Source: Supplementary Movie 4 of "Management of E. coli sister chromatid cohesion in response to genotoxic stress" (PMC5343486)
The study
The authors treat Escherichia coli with DNA-damaging drugs, mainly mitomycin C (MMC, which crosslinks the two DNA strands), and study sister chromatids, nucleoids and the role of the SOS-induced protein RecN.

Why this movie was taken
It follows wild-type cells around a short drug exposure; a separate movie shows a recN mutant. Cells sit in a microfluidic chamber at 37 °C. Fresh minimal medium was perfused for 20 min, 10 µg/ml MMC for 10 min, then clean medium for about 3 h. Single greyscale panel, spinning-disk confocal, 63x. Cell division and nucleoids were followed; the signal is probably the DNA-binding protein HU fused to mCherry, used elsewhere in the paper to label nucleoids, but the caption does not name the marker. Images were taken every 3 min; there are 59 frames. No clock or scale bar is visible, and it is not stated which frame corresponds to the drug pulse.

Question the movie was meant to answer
What happens to growth, division, cell shape and nucleoids in wild-type cells given a short MMC exposure?

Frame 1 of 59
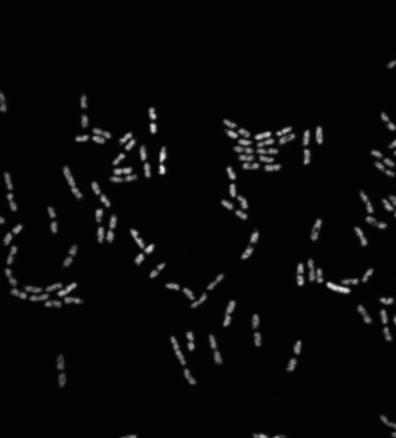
These E. coli cells are probably still growing undisturbed: if the movie starts with the medium perfusion, mitomycin C is yet to arrive. The signal, probably HU-mCherry coating the chromosome, shows each cell's nucleoid rather than its envelope, so cell borders must be inferred from the dark, DNA-poor gaps.

In a healthy cell the chromosome replicates from oriC to ter, sister copies move apart as they are made, and FtsZ builds the division septum in the cleared midcell. The population fits that cycle without synchrony. Some nucleoids are single compact rods, many are two-lobed, as expected of chromosomes caught replicating and separating, and others lie as end-to-end pairs across a clear gap, either in a cell ready to divide or in newborn sisters. Small side-by-side clusters and chains are probably recent descendants of common mothers. One long, bright, undivided nucleoid stands out, perhaps a cell already failing to segregate its DNA.

Mitomycin C crosslinks will block replication forks. From other work, RecA on the exposed single-stranded DNA triggers LexA self-cleavage, switching on SOS genes including sulA, which inhibits FtsZ, and recN, which helps keep sisters together for repair. The movie asks whether wild-type cells stop dividing, remodel their nucleoids and then recover.

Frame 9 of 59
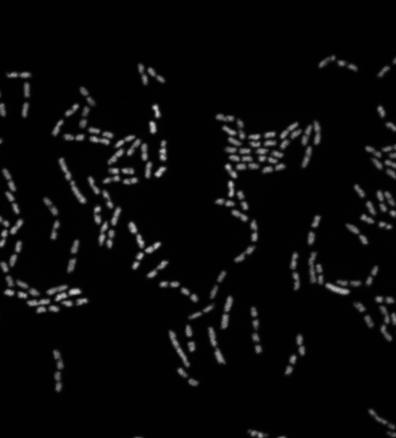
The cells are still growing and segregating their chromosomes, with no sign of a damage response. Many nucleoids that were single or two-lobed have resolved into separate masses. Two isolated pairs, one at the lower left and one below the centre, have each become a row of four, spread over spans about 30% and nearly 50% longer. Replication and sister separation are therefore keeping pace with elongation. Division probably continues too: in one pair near the upper left cluster, the lower nucleoid has swung out of line with its partner, as expected once a septum frees two daughters, though the envelope is unseen.

If the movie starts with the perfusion, this is about 24 min, so mitomycin C has only just arrived. Blocked forks and SulA inhibition of FtsZ would need longer to show.

The bright elongated nucleoid remains undivided, supporting a pre-existing segregation defect. The temporary dimming affected all cells together, so it is probably focus or illumination rather than HU loss. The extra cells at the top probably drifted in.

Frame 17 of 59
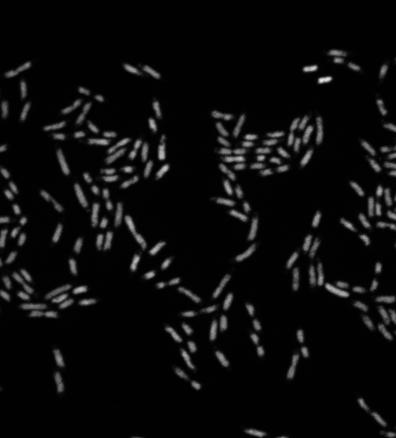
Many cells are now reversing chromosome segregation, the first visible damage response. Paired or two-lobed nucleoids draw together into single smooth rods: the isolated row of four at the lower left becomes two rods over almost the same span. The change emerges around frames 13–14 and is widespread by frame 16. If the movie starts with the perfusion, that is about 6–15 min after mitomycin C ended, consistent with SOS induction.

Merging requires an open septum. In the four-nucleoid family right of centre, one pair fuses while the other stays apart, probably because division had already separated it. The row of four below the centre is still resolved but bends at its middle gap, so that division probably finished, while its outer pairs may only lag. These persistent gaps argue against defocus.

RecN, an SMC-like protein, probably helps re-pair sisters so that intact copies can template repair. In other work RecN keeps sister contacts high under mitomycin C and also compacts the nucleoid (PMC10165496), so both could contribute here, and this movie alone cannot separate the two. SulA-driven filamentation is not yet evident.

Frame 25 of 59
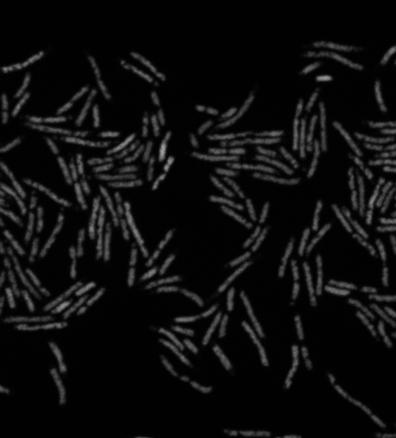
The cells are now filamenting: growth continues while division is blocked, probably by SulA inhibition of FtsZ. The isolated row of four nucleoids below the centre fuses two by two by frame 23, the lower pair first, then lengthens into two long rods. Division had therefore finished only between the pairs, and the flanking septa were still open. In the top group, one rod more than doubles in length. Its bright, compact neighbour barely lengthens, probably because it is not growing.

Fusion and lengthening are gradual until frame 23. In the single step to frame 24 the nucleoids become a quarter to nearly a half longer, dimmer and granular. The area covered by DNA jumps as much as in the four or five preceding intervals together, so an unrecorded gap of perhaps 10–15 min is likely and later clock times are uncertain.

The DNA probably loosens from the compact, merged state and spreads along the filaments, which fits completion of some repair but does not prove it. Dilution of HU, its partial release from DNA, or changed imaging could also lower the signal. Renewed sister separation is not yet clear.

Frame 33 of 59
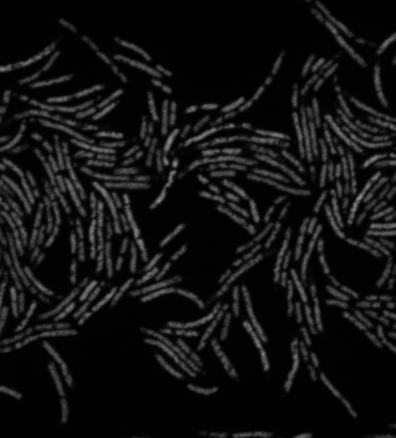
The filaments are starting to segregate their chromosomes again while they keep elongating, the first sign of recovery. In the isolated pair at the lower left, the lower rod lengthens by more than half and splits into two unequal masses. The filament projecting from the top of the central group extends and resolves into a row of nucleoids, as does one at the upper left, which nearly doubles in length. The gaps open gradually and are clearest from about frame 30.

Separation implies that enough crosslinks are repaired and links between sisters released for forks to finish and copies to part. RecN-aided pairing has probably served its purpose, though RecN is not seen here. Division seems to lag, plausibly because SulA must first be degraded by Lon; some nucleoids swing out of line, so a few septa may have closed.

Recovery is uneven: the two long rods below the centre lengthen only slightly and stay largely unsplit, perhaps because they carry more damage.

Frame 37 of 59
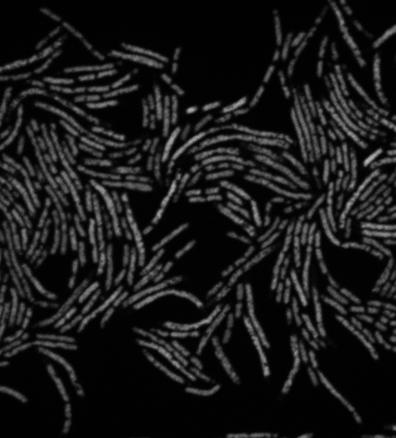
Recovery is spreading: growing filaments are parting more of their DNA, and some now probably release shorter cells. In the isolated lower-left pair, both rods lengthen and small masses separate toward one end. Near the top of the upper-left group, a short two-nucleoid unit swings almost upright by frame 37, while its neighbour keeps its old direction. The filament above the central group lengthens and bends sharply at a DNA-free gap. These swings suggest closed septa, though passive bending remains possible without an envelope marker. Clearing DNA from the gaps probably relieves SlmA's block on FtsZ while Lon removes SulA; in other studies, recovering filaments often bud short cells near their ends.

Not every cell keeps pace. The two long rods below the centre lengthen only modestly and stay largely unsplit. A few nucleoids, beside the central filament and at the right, become brighter and stay compact, perhaps in cells that have stopped growing, although focus may contribute.

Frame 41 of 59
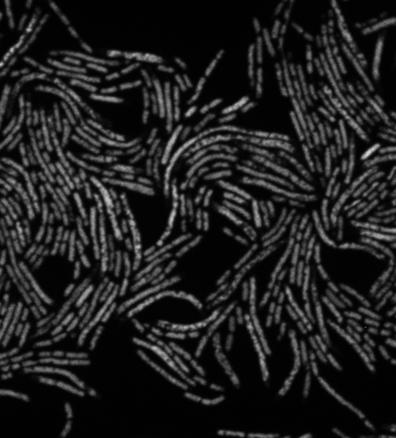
Recovering filaments are now dividing, releasing shorter cells that already carry separated nucleoids. In the isolated lower-left pair, the lower filament breaks at its gap: by frame 38 its longer part has swung up alongside the neighbouring rod, leaving a short unit with two nucleoid masses behind. The filament above the central group folds at its gap, and its parts lie side by side as two parallel rows by frame 41. Such independent movement is hard to explain by bending alone, so it strengthens the earlier hint of closed septa. FtsZ has therefore probably escaped SulA inhibition, with Lon clearing SulA as SOS signalling falls.

Off-centre cuts leave unequal products, which fits septa forming in whichever gap first becomes free of DNA rather than at the filament's middle.

Recovery remains asynchronous. The long curved filaments of the central group keep extending with nearly continuous DNA, as though growth still outpaces segregation, while the two rods below the centre change little. The bright compact nucleoid at the right also stays short, consistent with lasting arrest.

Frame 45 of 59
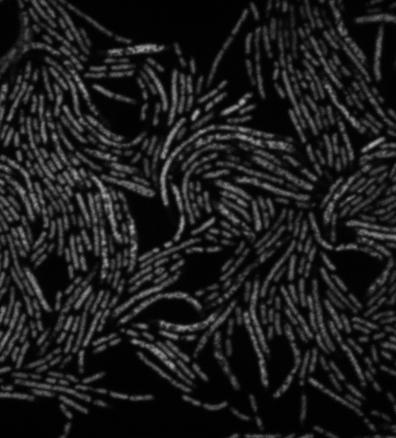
Recovery is consolidating: most cells keep growing, parting their chromosomes and probably dividing, so short families now fill much of the space between the filaments. Below the topmost row of the left group, an isolated cell lengthens its DNA by about a third, and its nearly continuous nucleoid resolves into lobes. The pairs beside it settle into parallel files, and a row of separated nucleoids extends outward from the lower-left group. In the crowded chamber, rods lengthening against their neighbours probably align and shove whole families. Such movement alone therefore becomes weaker evidence for a closed septum.

The sustained separation fits falling SOS signalling, with LexA presumably re-accumulating, though neither is visible here.

A minority lags behind. The large curved filament of the central group lengthens slightly with almost continuous DNA, and the rods below the centre still barely segregate. The filament along the upper edge has stopped lengthening but broadens, its granular DNA parted only by a narrow gap near one end, as if it swells without dividing. The bright compact cell at the right lengthens little. These cells probably carry unresolved damage or chromosome links.

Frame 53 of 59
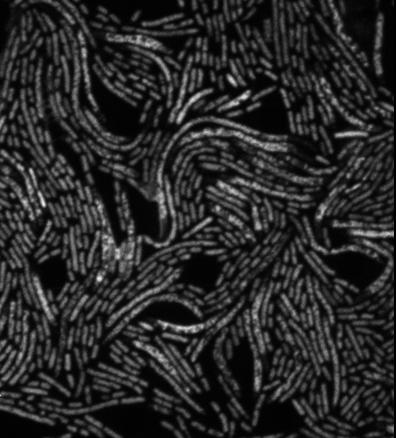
Recovered lineages now outgrow the damaged ones: short cells with one or two distinct nucleoids keep multiplying and fill the spaces below the broad upper-edge filament and along the bottom. Growth, chromosome separation and division therefore again keep pace, as expected if SulA has been cleared. In the upper pocket a few separate rods become a packed block by frame 49, although some cells may have been pushed in.

Long filaments still coexist with these families. The large curved filament of the central group reaches farther around its neighbours, by elongation or sliding, with nearly continuous DNA. The broad upper-edge filament gains little length, and its granular DNA closes over the former gap, so it does not complete segregation. The bright compact cell at the right lengthens by roughly a fifth, which weakens my reading of lasting arrest.

By frame 53, clefts open abruptly in the left group, beside a bright patch of blurred, overlapping nucleoids. Growth pressure probably buckled crowded cells over one another, though flow could contribute. The patch is therefore not evidence of extra DNA, and the brightening across all cells is probably optical.

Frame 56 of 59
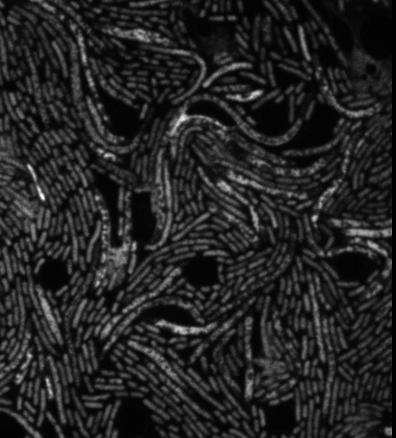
Recovered cells keep multiplying, and growth in the crowded chamber probably makes the long filaments buckle. Short cells with one or two nucleoids pack the earlier spaces along the bottom up to evenly spaced holes, which form a regular lattice and are probably chamber posts rather than sites of lysis.

Through frame 55 the central group's large curved filament shifts little. By frame 56 it has peeled from its kinked neighbour and bent into an S around one such post, while the cells above scatter. The whole field rearranges in this one step, and the bottom space fills about three times as fast as before. Another unrecorded gap or an inflow is therefore possible, and the filament may have buckled over several minutes rather than snapped. Its DNA stays nearly continuous through the bend, as if segregation or division is still incomplete.

In the upper right corner a long granular filament disappears between frames 54 and 55, and smooth haze around dark round voids then occupies its surroundings. Lysis or a bubble displacing cells could explain this. The hazy patches over cells elsewhere more probably reflect piling out of plane.

The bright compact cell at the right rotates and then cannot be followed, so its fate remains open.

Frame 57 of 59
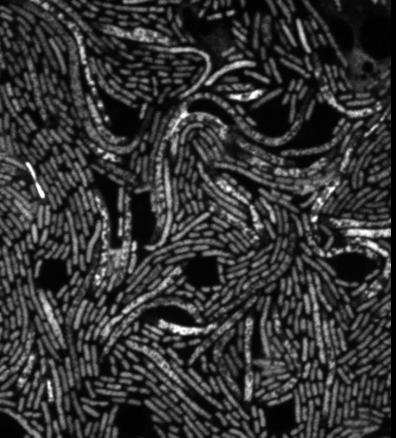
The crowded sheet changes much less over this interval: the S-shaped filament keeps its bends around the post, so neighbouring cells now probably hold the new shape. Release continues locally. In the fan of cells below it, one long granular filament leaves its place among the others, opening a DNA-free slit, while haze thickens near its former far end. A single interval is too short for growth or lysis to explain this easily, so it was probably squeezed aside or out of plane.

The S-shaped filament's DNA now resolves into a series of lobes, especially along its upper arc. Sharper focus throughout makes sudden segregation unlikely, so its chromosomes were probably already more parted than they looked, and division may be what lags. At the left, the thin, bright cell, whose DNA was already in two segments several frames earlier, keeps them meeting at a slight kink, possibly a late division. Short recovered cells otherwise change little.

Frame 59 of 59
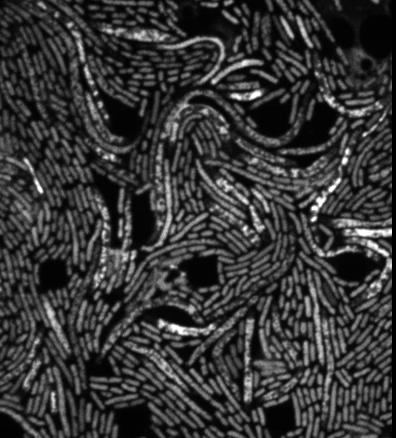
The crowded population is still relieving its packing stress in local bursts. Beside the square post below the centre, a long granular filament holds its place through frame 58, then disappears from the focal plane by frame 59. A hazy mesh of signal with dark holes replaces part of it, and a DNA-free gap widens near its former far end as neighbours shift. Buckling out of plane is the likeliest cause, but lysis spilling DNA and HU cannot be excluded.

Elsewhere, short recovered cells keep distinct nucleoids. The beaded chain at the right shows brighter, more discrete masses, rising from about 2.3 to 2.9 times the typical signal while short cells do not brighten. Local condensation of damaged DNA is plausible, though cells stacking or tilting into focus there could do the same. The thin bright cell at the left does not separate further, so its suspected division remains unproven.

The movie ends with two outcomes: most wild-type cells have merged their nucleoids, filamented, then resumed segregation and probably division, while a minority remain long filaments, some with incompletely parted DNA. Showing that RecN drives this recovery requires the mutant comparison.

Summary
*E. coli* copies its chromosome, moves the sisters apart and divides in the DNA-free gap. Crosslinks block replication forks, and the SOS response delays division while DNA is repaired. Times are nominal (3 min per frame). The field jumps between frames 23 and 24, where about 10–15 min are probably missing, and between frames 55 and 56, where more may be. The movie is also shorter than the protocol.

Until about frame 9 (24 min) cells grew and segregated normally. From frames 13–14 (36–39 min), and widely by frame 17 (48 min), separated nucleoids merged into smooth rods, as expected if RecN helps re-pair sisters. Separate nucleoids fell by about 16% from frame 14 to 19. By frame 25 (72 min) cells were filaments, probably through SulA inhibiting FtsZ, and their DNA had loosened. Gaps between nucleoids returned around frames 30–33 (87–96 min), and filaments probably divided by frame 41 (120 min). Median nucleoid length, doubled by frame 26, was back at its starting value by about frame 48. Short cells then filled the chamber through frames 53–59 (156–174 min), while a minority remained long. RecN, SulA and SOS activity were not imaged.

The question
The movie answers it partly. Growth continued in most cells after the inferred exposure, nucleoids merged (frames 13–17), and cells became long filaments as division stalled (frame 25). Segregation resumed first (frames 30–33), followed by probable division into shorter cells (frames 38–41), which multiplied (frames 53–59). Division and cell shape are inferred, because no envelope is visible and crowding moves cells. The pulse is unmarked, so delays are approximate, and no untreated cells are shown.

In the companion *recN* movie, the number of separate nucleoids shows no comparable dip, the longest nucleoids keep lengthening instead of shortening again, and hazy patches suggesting lysis appear late. This supports a role for RecN in merging and recovery, as does separate work in which wild-type nucleoids compact after mitomycin C and *recN* nucleoids do not (PMC10165496). Whether merged nucleoids are paired sisters needs locus labelling.

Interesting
Cells recover unequally. Short families arise while neighbouring filaments stay long (frames 41–59), and one filament at the upper edge stops lengthening and broadens (frames 37–53). They may differ in crosslink number, chromosome copies or SOS strength. I am confident of the difference, not its cause. Track lineages with a *sulA* promoter reporter, a membrane dye and labelled loci.

Some long filaments end with beaded nucleoids (frame 59, right side and upper left), unlike the smooth DNA of frame 25. The right-hand chain brightens while short cells do not (frames 57–59), so general focus is not the whole cause. It could be hypercondensation in dying cells, parted chromosomes without division, or stacked cells. Z-stacks, a viability dye and an FtsZ reporter would separate these.

Filaments bend and buckle late on (frames 53–59), with haze nearby. Growth pressure is the likely driver, but the possible gap before frame 56 leaves the speed of the S-shaped bend unknown. Haze could be piled cells or lysed contents; the smooth patch where a filament vanished at the upper right (frames 54–56) is a lysis candidate. Compare looser chambers and non-filamenting *sulA* mutants, controlling flow, and add a dye for extracellular DNA.

